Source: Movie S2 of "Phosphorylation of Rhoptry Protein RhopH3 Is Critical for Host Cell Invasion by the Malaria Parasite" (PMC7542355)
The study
The authors used CRISPR-Cas9 to change serine 804 of RhopH3, a phosphorylation site, to alanine in blood-stage Plasmodium falciparum (line R3_S804A, parent 3D7). They compare mutant and parent in growth, egress, red blood cell invasion, and RhopH3 location and release.

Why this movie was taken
It is one of two live recordings of the mutant (Movies S2 and S3), with a 3D7 recording (Movie S1) for comparison. Purified R3_S804A schizonts were mixed with fresh human red blood cells at 2% hematocrit, on cover glass coated with concanavalin A, and filmed at 37°C under 5% CO2 on a Zeiss Axio Observer. Single panel, greyscale transmitted light with a relief look (probably DIC; the mode is not stated), with no fluorescent marker described. 125 frames, 160 by 160 pixels. A small red label at bottom left may be a clock but cannot be read with confidence; frame interval and scale are not given.

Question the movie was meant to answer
How do mutant merozoites and red blood cells behave when they meet, and does any merozoite enter a cell?

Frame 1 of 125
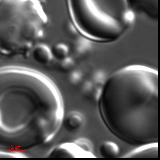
This movie sets free malaria parasites among the red blood cells they must enter to survive. An egressed merozoite has only minutes of good infectivity. In wild-type parasites it attaches, deforms the host membrane and turns its apex toward it. Rhoptry neck proteins and AMA1 then form a tight junction, and an actin-myosin motor drives entry within tens of seconds, often followed by host echinocytosis. RhopH3 is stored in the rhoptry bulb and released around invasion. With its partners it later supports nutrient uptake across the infected cell's membrane. The experiment asks whether losing the phosphorylation site at serine 804 disturbs any step from contact to entry.

At the start, egress has probably already happened. Small round bodies, roughly a fifth of a red cell's width and so consistent with merozoites, lie scattered between the host cells, several of them out of the focal plane. The irregular mass beside them, only partly in view, carries knobby projections and is probably a red cell that is already crenated, from a cause this movie did not record. The other red cells keep smooth outlines, and the most complete one shows its central dimple. A few bodies adjoin or overlap red cell rims, but one frame cannot separate attachment from chance proximity, and none is clearly entering. The body between the two large cells touches neither of them.

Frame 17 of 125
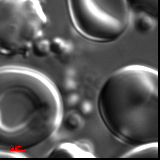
The mutant merozoites are making brief, reversible encounters with red cells, and one of them probably dents its host, but none goes on to enter. Late in the interval a merozoite comes up against the right-hand cell's lower edge. The membrane there bends shallowly inward, recovers as the parasite backs off, and bends again when it returns and lies flattened against the rim. By the end it has slid over or under that cell as a blurred spot and the dent has gone. Pressure from a parasite that grips weakly would explain this, although overlap at the rim could exaggerate the bend. The merozoite at the uppermost cell moves off, returns and separates again without denting it, so no tight junction held it, and no red cell newly crenates. The spot over the dimpled cell's edge has also left, so it was probably passing above or below the cell.

Merozoites in the gap change position and focal depth without steady progress, as expected of Brownian motion and small currents rather than motor-driven gliding. The merozoite between the two large cells barely moves while its neighbours wander, so it is probably held, perhaps by the concanavalin A-coated glass or a fine tether to the nearby cell. With the frame interval unknown, these short contacts alone cannot be blamed on S804A, since wild-type merozoites also make unproductive contacts.

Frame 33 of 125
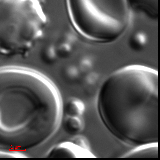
The mutant merozoites keep meeting red cells without committing to any. The one beside the uppermost cell touches its rim midway through the interval, moves well clear soon after, and ends unattached. The host membrane shows no lasting dent or wrapping there, so contact probably never progressed to strong, apically oriented adhesion, let alone a tight junction.

In the gap, merozoites pair, separate and change depth, consistent with diffusion. Yet they stay as a loose group, perhaps because the surrounding cells confine them or sticky surface material weakly links them. The merozoite between the two large cells still holds its place while a neighbour drifts close and ends up against it, which supports tethering; that new pairing involves two parasites, not parasite and host. A soft, shifting spot over the right-hand cell is probably a defocused merozoite above or below it, not an internalised one. All red cells remain smooth, with no sign of post-invasion echinocytosis.

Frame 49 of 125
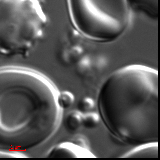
A mutant merozoite now makes the first lasting contact of the movie: it reaches the rim of the dimpled red cell early in the interval and stays at nearly the same point, while its neighbours keep shifting. Holding on against diffusion suggests real adhesion. The host's edge looks slightly kinked where they meet, perhaps early membrane deformation, though overlapping relief edges could mimic it. The parasite remains round and fully outside, so there is no entry, and its apex and any tight junction cannot be resolved. If this holds, S804A does not abolish initial attachment.

Other merozoites gather beside it and keep rearranging, so I can no longer say which was the tethered one. Another sits close to the uppermost cell's rim without visibly indenting it, while the one on that cell's far side leaves focus and disappears. A spot moving near the right-hand cell's lower edge is probably a merozoite above or below it. No echinocytosis follows.

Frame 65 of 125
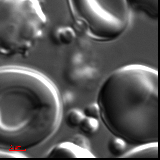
A mutant merozoite now provokes the deepest host response so far: the uppermost red cell buckles inward around a parasite at its rim, with membrane curving about much of the body. A notch appeared briefly at the same rim a few frames earlier and relaxed; the deep dent then formed abruptly at the end of the interval. In wild-type parasites, such wrapping follows engagement of Rh and EBA ligands and parasite motor force, before or at junction formation. S804A therefore probably leaves strong adhesion and deformation possible; whether this is the start of entry or a passing dent needs later frames.

The right-hand cell is dented as well. A lone merozoite leaves its place over or under that cell, presses into the lower edge, looks flattened against it, and does so again before drifting off, with the membrane springing back each time. Near the end a member of the central cluster pushes on the same cell farther up, and the edge kinks slightly there. The dimpled cell's merozoite held on for most of the interval, then detached out of focus, leaving a smooth rim; that long contact was thus reversible and formed no lasting junction. Neither new echinocytosis nor completed entry is visible.

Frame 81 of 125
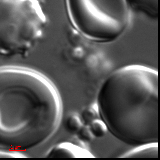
The uppermost red cell's deformation proves reversible: the membrane springs back while a mutant merozoite remains outside. The deep dent has largely relaxed soon after the last note, then a second deep pinch forms a little farther along the same rim, followed by shallower notches near the first site, before the contour smooths. Elastic recoil of the spectrin-supported membrane probably restores the shape each time the parasite's grip weakens. S804A parasites therefore seem able to deform a host cell in repeated waves, as wild-type merozoites also do (PMC4344246), but no stable junction followed here. A merozoite still touches the rim, though crossings and focus changes prevent me from saying it is the one that made the dents.

By the right-hand cell, four merozoites now cluster, with one or two pressing against its rim. They rearrange, and the kinked edge smooths again, so these contacts also look reversible. The lone merozoite below slips across that cell as a blurred spot and vanishes, more consistent with passing above or below than with entry. No red cell newly crenates.

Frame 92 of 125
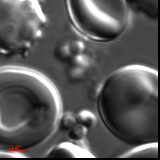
The mutant merozoites let go of one host and try others, still without entering. The group pressed against the right-hand cell pulls away early and that cell's rim rounds out. Three stay clumped in the gap, and one now lies against or very near the dimpled cell's edge. Their sticking to each other while rearranging suggests weak parasite-parasite adhesion, possibly through residual surface material.

A defocused merozoite drifts from beside this group to the right-hand cell, reaches its rim midway through the interval and stays there. The host edge looks slightly flattened at that point, perhaps early deformation, though the blur could mimic it. Staying put while its neighbours move suggests attachment, but the parasite is still outside.

The uppermost cell's rim is pinched again beside a merozoite, through most of the second half of the interval, and largely smooths only at the end as the parasites gather just below it. This fits repeated, reversible engagement without a stable junction. No red cell newly crenates.

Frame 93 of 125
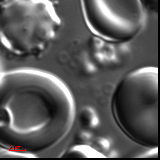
Mutant merozoites are now pressed on the uppermost red cell, while the contacts below look looser. All the red cells jump together in this single step and their inner relief changes too, so the field was probably both moved and refocused, perhaps after a pause; how fast these contacts changed, and which parasite is which, cannot be told across the break. The uppermost cell's rim bends slightly inward where one merozoite of the clump touches it, suggesting renewed adhesion and shallow deformation, but the parasites remain outside. The merozoite on the right-hand cell is no longer visible and that rim is smooth, so it either let go or was lost with the change of focus. The trio beside the dimpled cell has spread apart, consistent with weak mutual adhesion.

More of the crenated cell is now in view, rounded and covered in knobby projections. Since it was already irregular at the start, its shape cannot be linked to an entry seen here. A dark notch newly revealed at the dimpled cell's far side could be a membrane fold or a parasite; it does not demonstrate invasion.

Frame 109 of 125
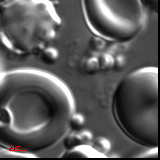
One mutant merozoite keeps a steady hold on the uppermost red cell throughout this interval while its companions go on exchanging places. It stays at nearly the same point, and the membrane beneath it remains shallowly dented without deepening or wrapping. This looks like sustained adhesion that does not progress to entry; whether its apex faces the host cannot be seen. Most of the clump drops away from that cell and lines up in the gap.

The dimpled red cell gains the newest contact. A free merozoite comes into focus beside it and reaches its rim about halfway through the interval. A parasite then occupies a point slightly farther along that rim to the end, though crossings and focus changes prevent me from saying it is the same one. Others crowd just below. The parasite at the rim stays round and outside, and the membrane neither wraps nor clearly indents, so there is no sign of entry. Another merozoite drifts into focus beside the crenated cell, with no visible response there. The notch in the dimpled cell never changes, making active entry there unlikely. No other red cell crenates.

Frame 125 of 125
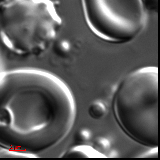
The mutant merozoites end the movie still outside the red cells, with their latest contacts undone. The parasite on the dimpled cell's rim does not hold. Early on, one slides across that edge as a fading spot and vanishes, without visible wrapping or a persistent dent, so it probably passed above or below. Another drifts into the gap.

The merozoite holding the uppermost cell shifts along its rim in the second half of the interval, and the shallow dent rounds out. Only then does the whole clump disappear, within a single frame, while the red cells stay still. Blurred material appears over the right-hand cell and at its edge in that same frame, so the clump may have been swept there out of focus. That is not evidence of entry, and flow rather than the parasites may have ended the last contact.

Across the movie, S804A merozoites adhered and sometimes seemed to deform hosts, but none visibly entered or triggered new echinocytosis. This would fit failure between deformation and stable junction or entry, though waning infectivity is an alternative, and only comparison with 3D7 can assign the cause. The red label is probably a 2 µm scale bar, not a clock.

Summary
Malaria merozoites must adhere to a red cell, deform it, orient their apex and form a tight junction before motor-driven entry. Here free S804A mutant merozoites were already scattered among red cells at frame 1, all smooth but one already crenated. Their early contacts were brief, though one probably dented the right-hand cell shallowly at about frames 12–16, and that cell was dented again at about frames 52–60. One merozoite held to the dimpled cell from about frame 37 to 63, then detached. At frames 65–66 the uppermost cell buckled deeply around another; this dent, a second pinch at frame 70 and shallower notches had all relaxed by about frame 77 with a merozoite still outside. Four parasites clustered against the right-hand cell, then withdrew at frame 82, and the uppermost cell was pinched again near frames 86–91. The field shifted and refocused at frame 93. From then to about frame 115 one merozoite held a shallow dent in the uppermost cell; the rim then smoothed, and the clump vanished at frame 121. Real times are unknown because the frame interval is not given.

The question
Mutant merozoites approached red cells, sometimes stayed attached and probably deformed them, but I saw none enter. The movie answers this partly. Frames 37–63 and 93–115 show the longest well-followed contacts, frames 65–77 the deepest deformation and its recovery. In the 3D7 recording (Movie S1), a schizont ruptures at the start, a neighbouring cell is strongly deformed by about frame 20, a round body lies inside its outline by about frame 48–80, and the same cell crenates from about frame 215: probably one completed invasion. In the other mutant recording (Movie S3), a merozoite stays at one cell's rim for about 150 frames, then leaves without visible entry. This contrast fits a mutant defect after attachment, but it rests on very few contacts. Egress was not filmed here, so these merozoites may have been too old to invade, and wild-type merozoites also fail often. Absence of entry is less certain for parasites that left focus or the field. Apical orientation, rhoptry release and junction formation are not visible. Many contacts timed from egress in both lines are needed.

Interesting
1. Red cells recovered from denting without new echinocytosis (frames 65–77). In other work, echinocytosis starts about half a minute after entry, does not follow every invasion, and can follow rhoptry release even when the tight junction is blocked (PMC4344246), so these attempts may have stopped before rhoptry release. But in the 3D7 movie crenation came more than 130 frames after apparent entry, so this movie may also be too short to show it. Confidence: moderate for recovery, low for the stage. Test: image a calcium dye in both lines with cytochalasin D to arrest entry, filming for several minutes after each contact.

2. Merozoites repeatedly clumped and rearranged (frames 69–92). Residual surface material or concanavalin A may link them weakly, reducing contact with hosts. Confidence: moderate for clumping, low for cause. Test: compare both lines on uncoated glass, measuring pair lifetimes and surface-protein shedding.

3. One red cell was crenated from the start, and the dimpled cell had a stable notch, revealed at frame 93. Crenation could follow an earlier invasion or failed attempt, as the 3D7 cell's late crenation suggests, or reflect storage or glass damage; the notch could be a fold or a parasite. Confidence: low. Test: record from before egress with a DNA dye and focal stacks, including parasite-free controls.

